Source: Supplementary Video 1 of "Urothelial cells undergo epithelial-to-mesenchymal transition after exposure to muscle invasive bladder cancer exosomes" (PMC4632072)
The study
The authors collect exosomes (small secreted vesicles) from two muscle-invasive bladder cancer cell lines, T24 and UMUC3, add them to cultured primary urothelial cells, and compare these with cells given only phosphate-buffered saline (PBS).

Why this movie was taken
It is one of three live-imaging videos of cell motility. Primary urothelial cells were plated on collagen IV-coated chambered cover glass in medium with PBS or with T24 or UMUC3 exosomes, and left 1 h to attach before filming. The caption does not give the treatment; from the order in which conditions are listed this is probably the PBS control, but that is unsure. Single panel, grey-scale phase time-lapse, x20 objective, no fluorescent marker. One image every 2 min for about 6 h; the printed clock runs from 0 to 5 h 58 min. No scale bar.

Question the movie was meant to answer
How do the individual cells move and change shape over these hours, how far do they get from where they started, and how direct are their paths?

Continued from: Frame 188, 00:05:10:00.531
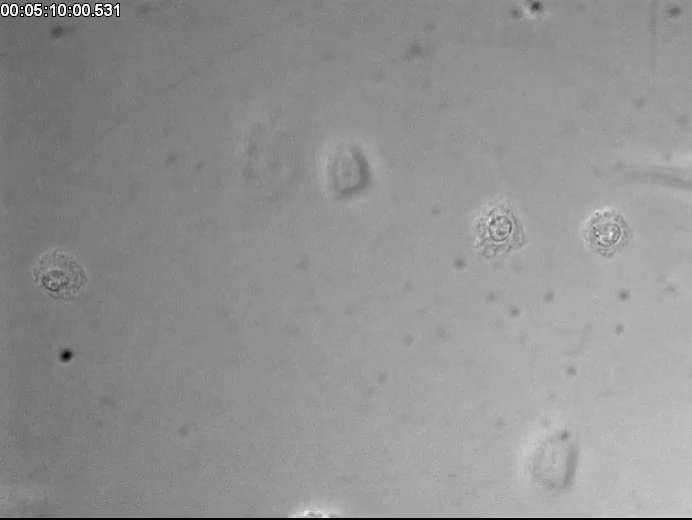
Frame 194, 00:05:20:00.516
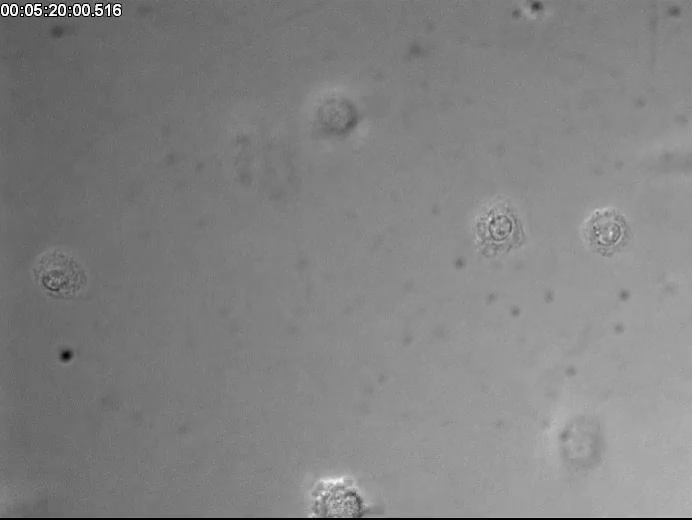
The once-knobbly cell has turned its long leftward run into an upward one, so even its most direct path is cut by repolarisation. It climbs just over its own width, fastest from 5 h 14 to 5 h 18, while drawing in its corners and becoming small and round. It shows no clear blebs and doesn't stop, so contraction probably removed the old front while enough adhesion and actin assembly remained for travel. It turned beside the large upper cell, whose thin lamella may extend beyond its vesicles; contact-induced repolarisation is possible, but no contact is visible. That flat cell itself shifts slightly downward and left.

The lower-right cell moves right and up, past the fixed spot. Its dense right edge leads initially and then fades, so I was wrong to treat that edge as a reliable rear.

The cell at the bottom edge enters thick and beaded, probably contracted or blebbing. It may be crawling, or carried by an unseen neighbour. The faint neighbour has nearly left, and the three compact cells stay put.

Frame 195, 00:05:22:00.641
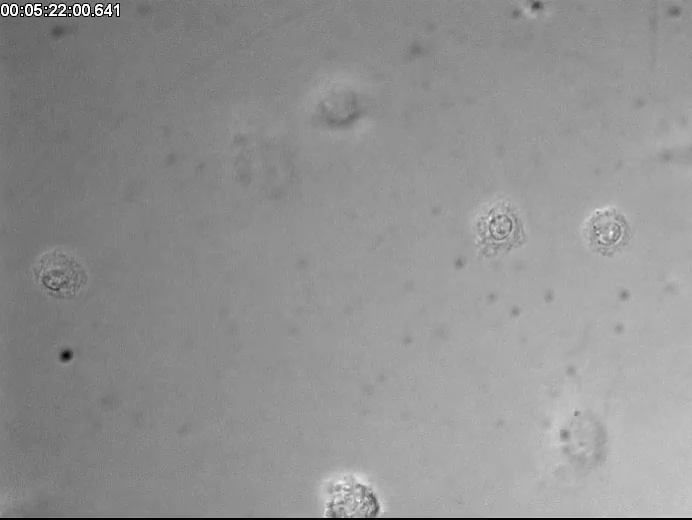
The once-knobbly cell is spreading out of its small, round state while still travelling upward, so it seems to be converting contraction back into polarised crawling. Its body broadens and loses its circular outline, while a dense lower edge trails behind a diffuse pale zone above. That zone may hold a new lamella, though phase shading makes its edge uncertain. Probably cortical tension is falling at the top while myosin still holds the rear.

The cell at the bottom edge shifts about a quarter of its width rightward and slightly up, toward the side where a short projection stood out two minutes ago. Its right margin is now smoother, but it remains thick and lumpy. Movement that fast in this state fits contraction-assisted crawling, or towing by an unseen partner.

The lower-right cell edges right, uncovering more of the fixed spot, and a small dark bead appears at its upper margin, perhaps a granule or bleb. The faint neighbour slides farther out, and the compact cells stay put.

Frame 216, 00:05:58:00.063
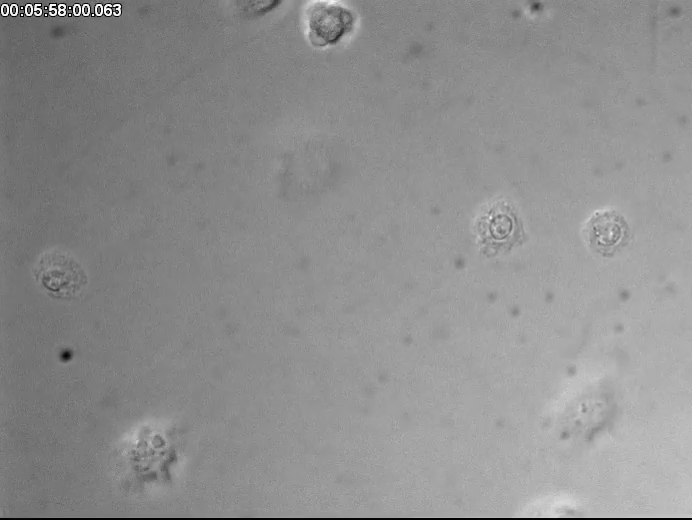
The once-knobbly cell has entered another contractile episode, again stopping its travel. It elongates across its path with a dense trailing edge by 5 h 28 and climbs as a compact body to near the upper field edge by 5 h 34. Blebs cover it at 5 h 36, two minutes later, and it soon stalls there, still lobed at the end. No partner touches it in view when blebbing begins, and a second cell appears beside it only late, so contact is probably not required.

The bottom-edge cell loses its beads, spreads a pale fan and runs several widths rightward until it is leaving the field. Its unaccompanied spread crawling makes my towing idea unlikely. The lower-right cell thickens, becomes beaded, moves left, then respreads and returns. The large upper cell slides right without rounding, while a newcomer at lower left crawls in beaded.

Three of the nine original cells have left the field and the three compact ones are still in view, so motility is uneven, and the crawlers' paths are rarely direct. Contraction–respreading cycles probably reset polarity repeatedly.

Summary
Primary urothelial cells on collagen IV crawl when a new lamella becomes the dominant front and the opposite side retracts. Rac-driven actin assembly and RhoA–myosin contraction probably set this balance, though neither was imaged. At 0 h, nine attached cells range from compact to thinly spread. By 44 min some spread cells are crawling while the compact ones stay put, but fronts repeatedly change side. The once-knobbly cell shows the cycle best. It crawls, collapses into blebs at 2 h 54–2 h 58 as its front closes on the faint neighbour, becomes a smooth sphere at 3 h 14 and spreads again from about 3 h 16. It blebs again at 4 h 06, becomes a smooth sphere at 4 h 20 and crawls by 4 h 30. After a brief beaded phase at 4 h 36–4 h 40 it runs left, then upward, and blebs near the field edge from 5 h 36. The lower-right cell has milder episodes. Three original cells leave; the three compact cells remain, with only limited shifts.

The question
Motility is very uneven. By coarse tracks, the once-knobbly cell ends nearly five spread-cell widths from its start after a path of about thirteen (net-to-path ratio about 0.4), with one long, fairly direct run (4 h 44–5 h 10). The uppermost left cell crawls about seven widths but is only about two from its start when it exits near 3 h 42 (ratio about 0.3). The faint neighbour is the most direct: it wavers until 3 h 10, then slides almost straight to the right, about three and a half widths from its start by 4 h 30. The lower-right and large upper cells end within about one width of their starts despite repeated movement. The far-left compact cell stays put, its middle counterpart makes half-width excursions but ends about a third of its width away, and the farthest right moves about its own width (2 h 58, 3 h 24, 4 h 20). Spread cells alternate between flat, elongated and contracted forms. The movie answers partly: exits cut paths short, thin lamellae fade, and there is no scale bar. It cannot show an exosome effect alone, and its PBS identity is unconfirmed.

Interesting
1. Contraction may reset polarity. The once-knobbly cell blebs or rounds, then respreads, often in a new direction (2 h 58–3 h 24, 4 h 06–4 h 30). I am confident the episodes are reversible, but unsure that they cause turning. Imaging RhoA and Rac sensors with F-actin, then mildly inhibiting ROCK or myosin, would test this.

2. The compact cells may be a separate population: poorly adherent, differentiated or non-viable. Their low motility is clear, and the two on the right move mainly when a spread cell touches or sweeps past them, so they may be carried passively. The cause is not clear; their sharp nucleus-like outlines could fit damage. Calcein and a dead-cell dye during filming, then staining for paxillin and uroplakins, would separate these explanations.

3. Contact does not lastingly repel the once-knobbly cell, yet three of its collapses (2 h 54, 4 h 06, 4 h 36) begin beside other cells, while the last (5 h 36) begins alone. Compact neighbours shift during several contacts (3 h 10, 4 h 08, 4 h 24–4 h 30). This could reflect brief, weak contact inhibition and mechanical pushing or traction. Confidence is moderate for the association and low for the mechanism, from so few encounters. Traction-force microscopy, E-cadherin imaging and scoring many collisions would test it.

